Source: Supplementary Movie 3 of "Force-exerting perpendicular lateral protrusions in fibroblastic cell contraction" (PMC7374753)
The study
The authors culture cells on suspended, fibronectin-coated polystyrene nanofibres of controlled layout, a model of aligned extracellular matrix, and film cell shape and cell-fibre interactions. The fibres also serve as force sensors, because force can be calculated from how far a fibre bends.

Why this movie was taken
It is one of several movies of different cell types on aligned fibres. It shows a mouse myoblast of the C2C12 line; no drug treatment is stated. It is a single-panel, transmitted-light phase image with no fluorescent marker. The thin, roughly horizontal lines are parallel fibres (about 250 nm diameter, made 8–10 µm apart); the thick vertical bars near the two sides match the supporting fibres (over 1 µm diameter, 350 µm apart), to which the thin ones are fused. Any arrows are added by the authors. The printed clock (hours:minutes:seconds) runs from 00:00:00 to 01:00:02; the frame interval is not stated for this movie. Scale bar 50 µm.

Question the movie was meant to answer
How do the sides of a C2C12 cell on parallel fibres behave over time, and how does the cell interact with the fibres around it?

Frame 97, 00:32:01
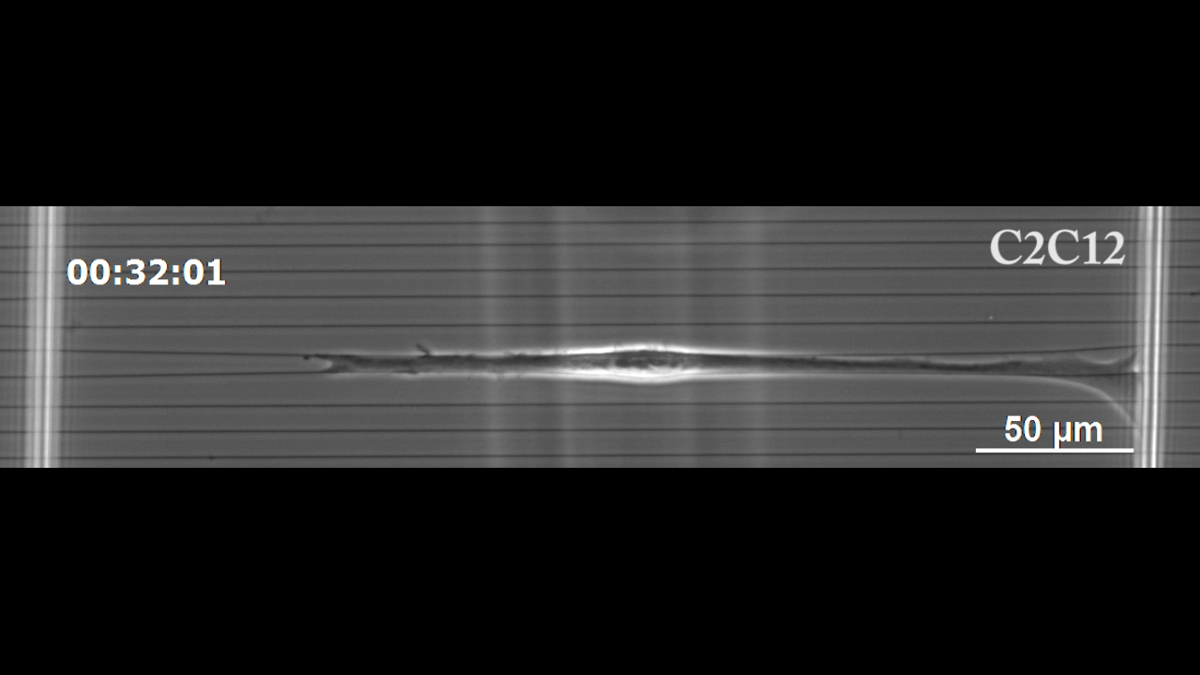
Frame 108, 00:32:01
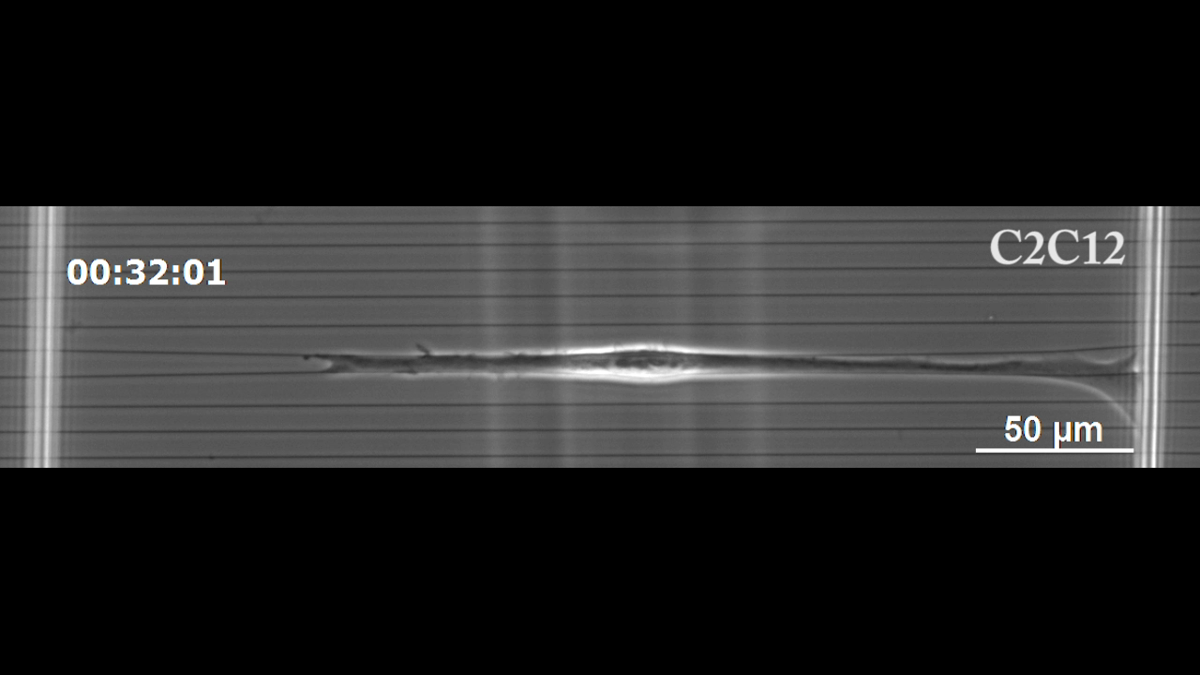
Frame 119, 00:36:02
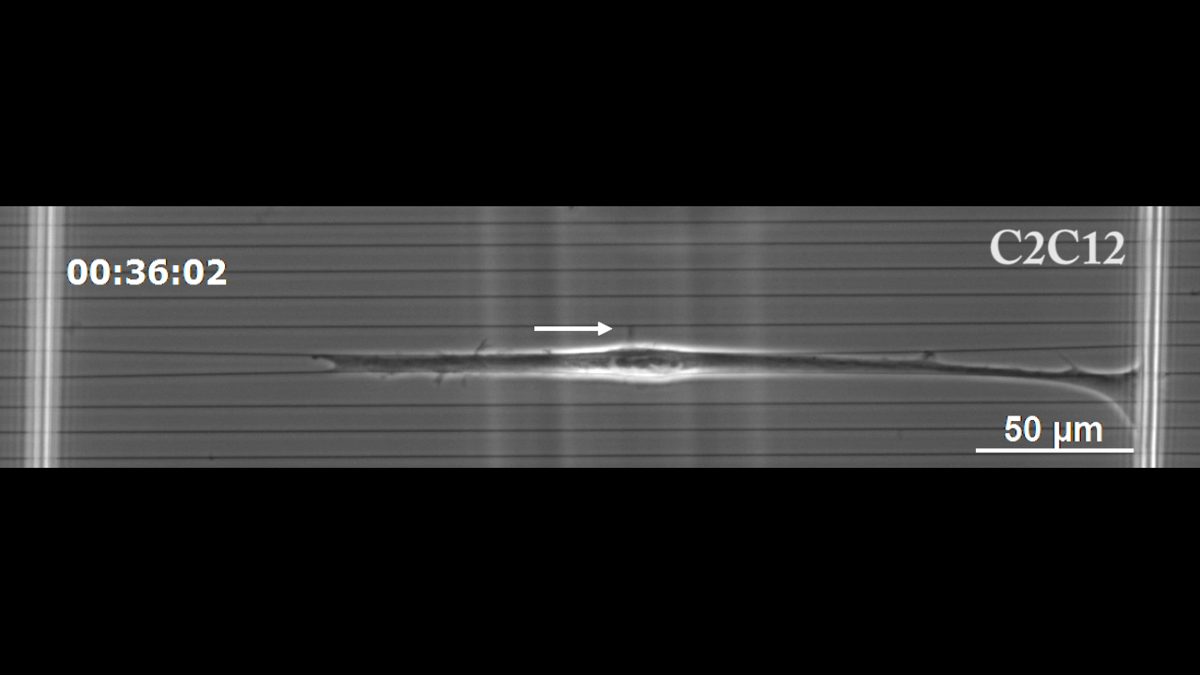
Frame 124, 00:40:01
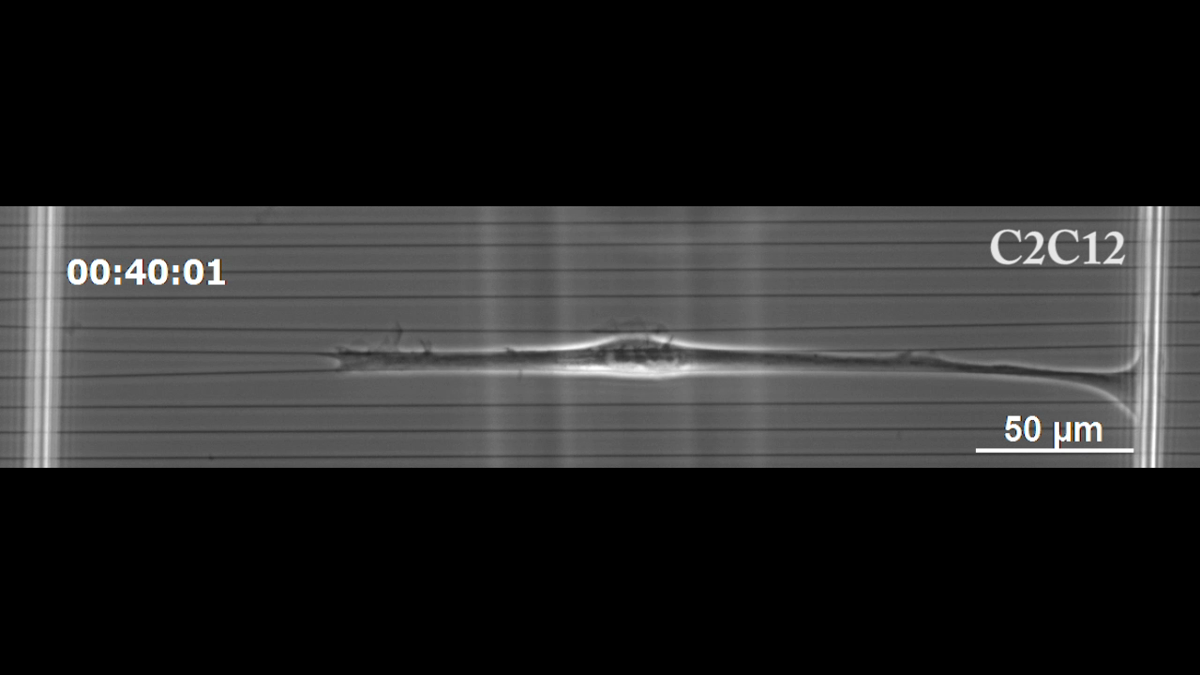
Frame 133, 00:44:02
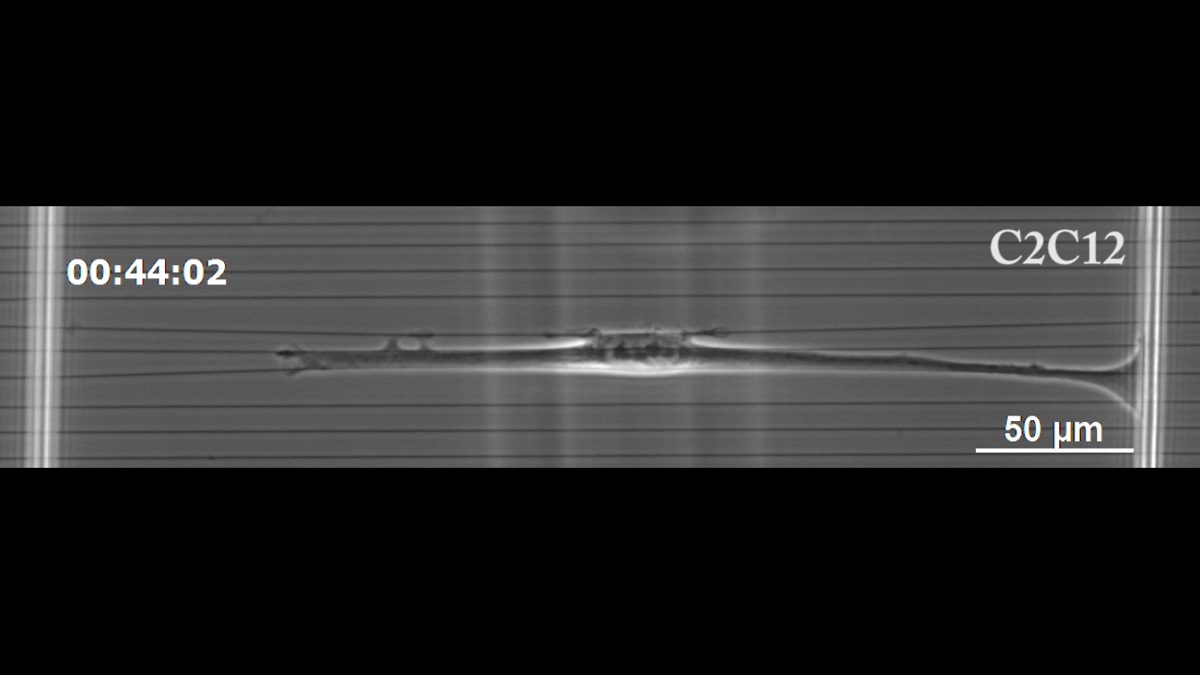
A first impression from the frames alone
A single lateral strand captures a neighbouring fibre, loads it at once and becomes a broad suspended bridge. Seen: for about 32 min, side spikes stop short of the fibre and vanish. At 00:36:02 a strand from the body reaches the fibre, already bent by about 0.3 µm. The bend is about 2 µm at 00:40:01 and about 3 µm at 00:44:02, when the gap beside the body is filled over about 28 µm. Unheld fibres on the other side stay put. Inference: the contact is adhesive and contractile from its first minutes, so a thin lateral process can start sideways spreading onto a new fibre, with pulling and widening proceeding together. Actin, integrins and myosin are unlabelled.

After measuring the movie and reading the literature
Thin side strand tugs fibre before spreading
A muscle precursor cell touches the next fibre with one thin strand that is already bending the fibre slightly in the first image of contact, and over the next minutes the contact widens into a broad sheet and the pull grows, which is the sequence the source paper set out to show.

Not testable here: the order of pulling and widening within 4 min, and the cause, since actin, integrins and myosin are unlabelled and no inhibitor was used. One test went against generality: in MEF no clear bend precedes the bridge.

The cell lies along two parallel fibres and for half an hour throws out side spikes that, by eye, do not hold the next fibre. The movie has 16 images 4 min apart, each repeated.

The capture is real in this one cell. Against unheld fibres, the third fibre is still to within 0.04 µm at the future contact site until 32 min. At 36 min, when one strand spans the gap, it is bent by 0.33 µm, with scatter 0.02 µm. With the strand left out of the fit, the apex falls at x=620 px (600-635), agreeing with the strand at about 631. The bend grows to about 2 µm at 40 min, 3 at 44 and 4 by 48-60, while unheld fibres stay within 0.03 µm. This is load, not drift.

Two parts of the first reading need softening. The broad bridge is not shown to come from the strand alone: at 40 min a wide ruffle lies over the fibre beside a bulging body, and a second strand touches farther left, which is a two-legged bridge at 44 min. And 'at once' means within 4 min. The held fibres move 1.0-1.5 µm toward the captured one, so the cell draws its fibres together; contraction is the natural but untested reading.

Counting this movie, 3 of 5 capture movies show a small bend before the wide sheet: C2C12, HeLa (0.06, 0.24, 0.40, 0.63 µm) and hMSC (0.16 and 0.25 µm with a strand, then 0.56 to 4.0; a check, no unheld reference). MEF does not show it clearly, on a fibre already touched elsewhere. In MOESM17 the fibre was moving before the arrowed contact, so it is no test. Each is one cell.

The source paper reports this as its main result: it names the strand a twine and the sheet a force-exerting protrusion, sets out the steps (Fig 3), measures widening (Fig 4), plots twine and protrusion forces (Fig 6a), and prints this very cell (Supplementary Fig 1). What it omits is bending below 2 µm, its limit for counting a twine as pulling. Thin processes bending fibres are also known in platelets. I judge the finding correct and ordinary. A 1 s movie with a force fit from first touch would settle whether tension comes before widening.

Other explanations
1. Drift or focus: under 2%; unheld fibres move 0.03 µm or less while the captured one moves 0.33 to over 4 µm. 2. Dark strand biasing the position: explains at most the spike at x=630; the bend covers the whole fibre and fits with the strand left out. 3. Passive bend from cell movement: about 20%. The held fibres move toward the captured fibre, which would slacken a passive strand; at 36 min they had shifted only about 0.08 µm since 32 min. Not excluded without myosin inhibition. 4. A ruffle or body bulge forms the sheet and the strand is incidental to widening: about 35%. The ruffle at 40 min spans most of the later bridge, yet load is present at 36 min with the strand alone. MEF, with no clear early bend before the bridge, fits this rival. 5. Rear release at 28-36 min let the body shift sideways: timing fits, one case, untested.

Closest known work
Nearest: PMC7374753 (opened; the source): same cell, same event, same explanation; left over are only bends below 2 µm and their order relative to widening. PMC5668372 (opened, passages): platelet filopodia attach to fibrin fibres, contract, and pull and kink them; a thin process bends a fibre, other cell, no widening into a sheet. PMC6689027 (opened, passages): filopodia pull on fibronectin-coated beads with about 3-5 pN, dependent on myosin IIA; beads, not fibres. PMC2910478 (opened, passages): filopodia linking protrusion and contraction on flat substrates. PMC4167701 and PMC3791455 (search abstracts only, checks, not opened): filopodia adhesions mature with lamellipodium advance; filopodia hold first, lamellipodium follows.

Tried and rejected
Drift or focus: rejected with unheld fibres. The captured fibre as the one released by the cell rear: rejected; it is a third fibre about 26 px above the released one. Gap measure for early spikes: discarded, halo. First fibre tracker jumped at 52-60 min; replaced. A HeLa crop missed the captured fibre; redone. Two hMSC tracking attempts failed; the third worked and replaces my earlier by-eye view that hMSC bends only while the bridge broadens. MEF came out without a clear early bend; the MEF scale bar was not detected and 0.32 µm per pixel was assumed. MOESM17 gave no step at contact; its scale was not independently detected. The bend exactly at x=632 could not be followed after 40 min because the cell covers the fibre.

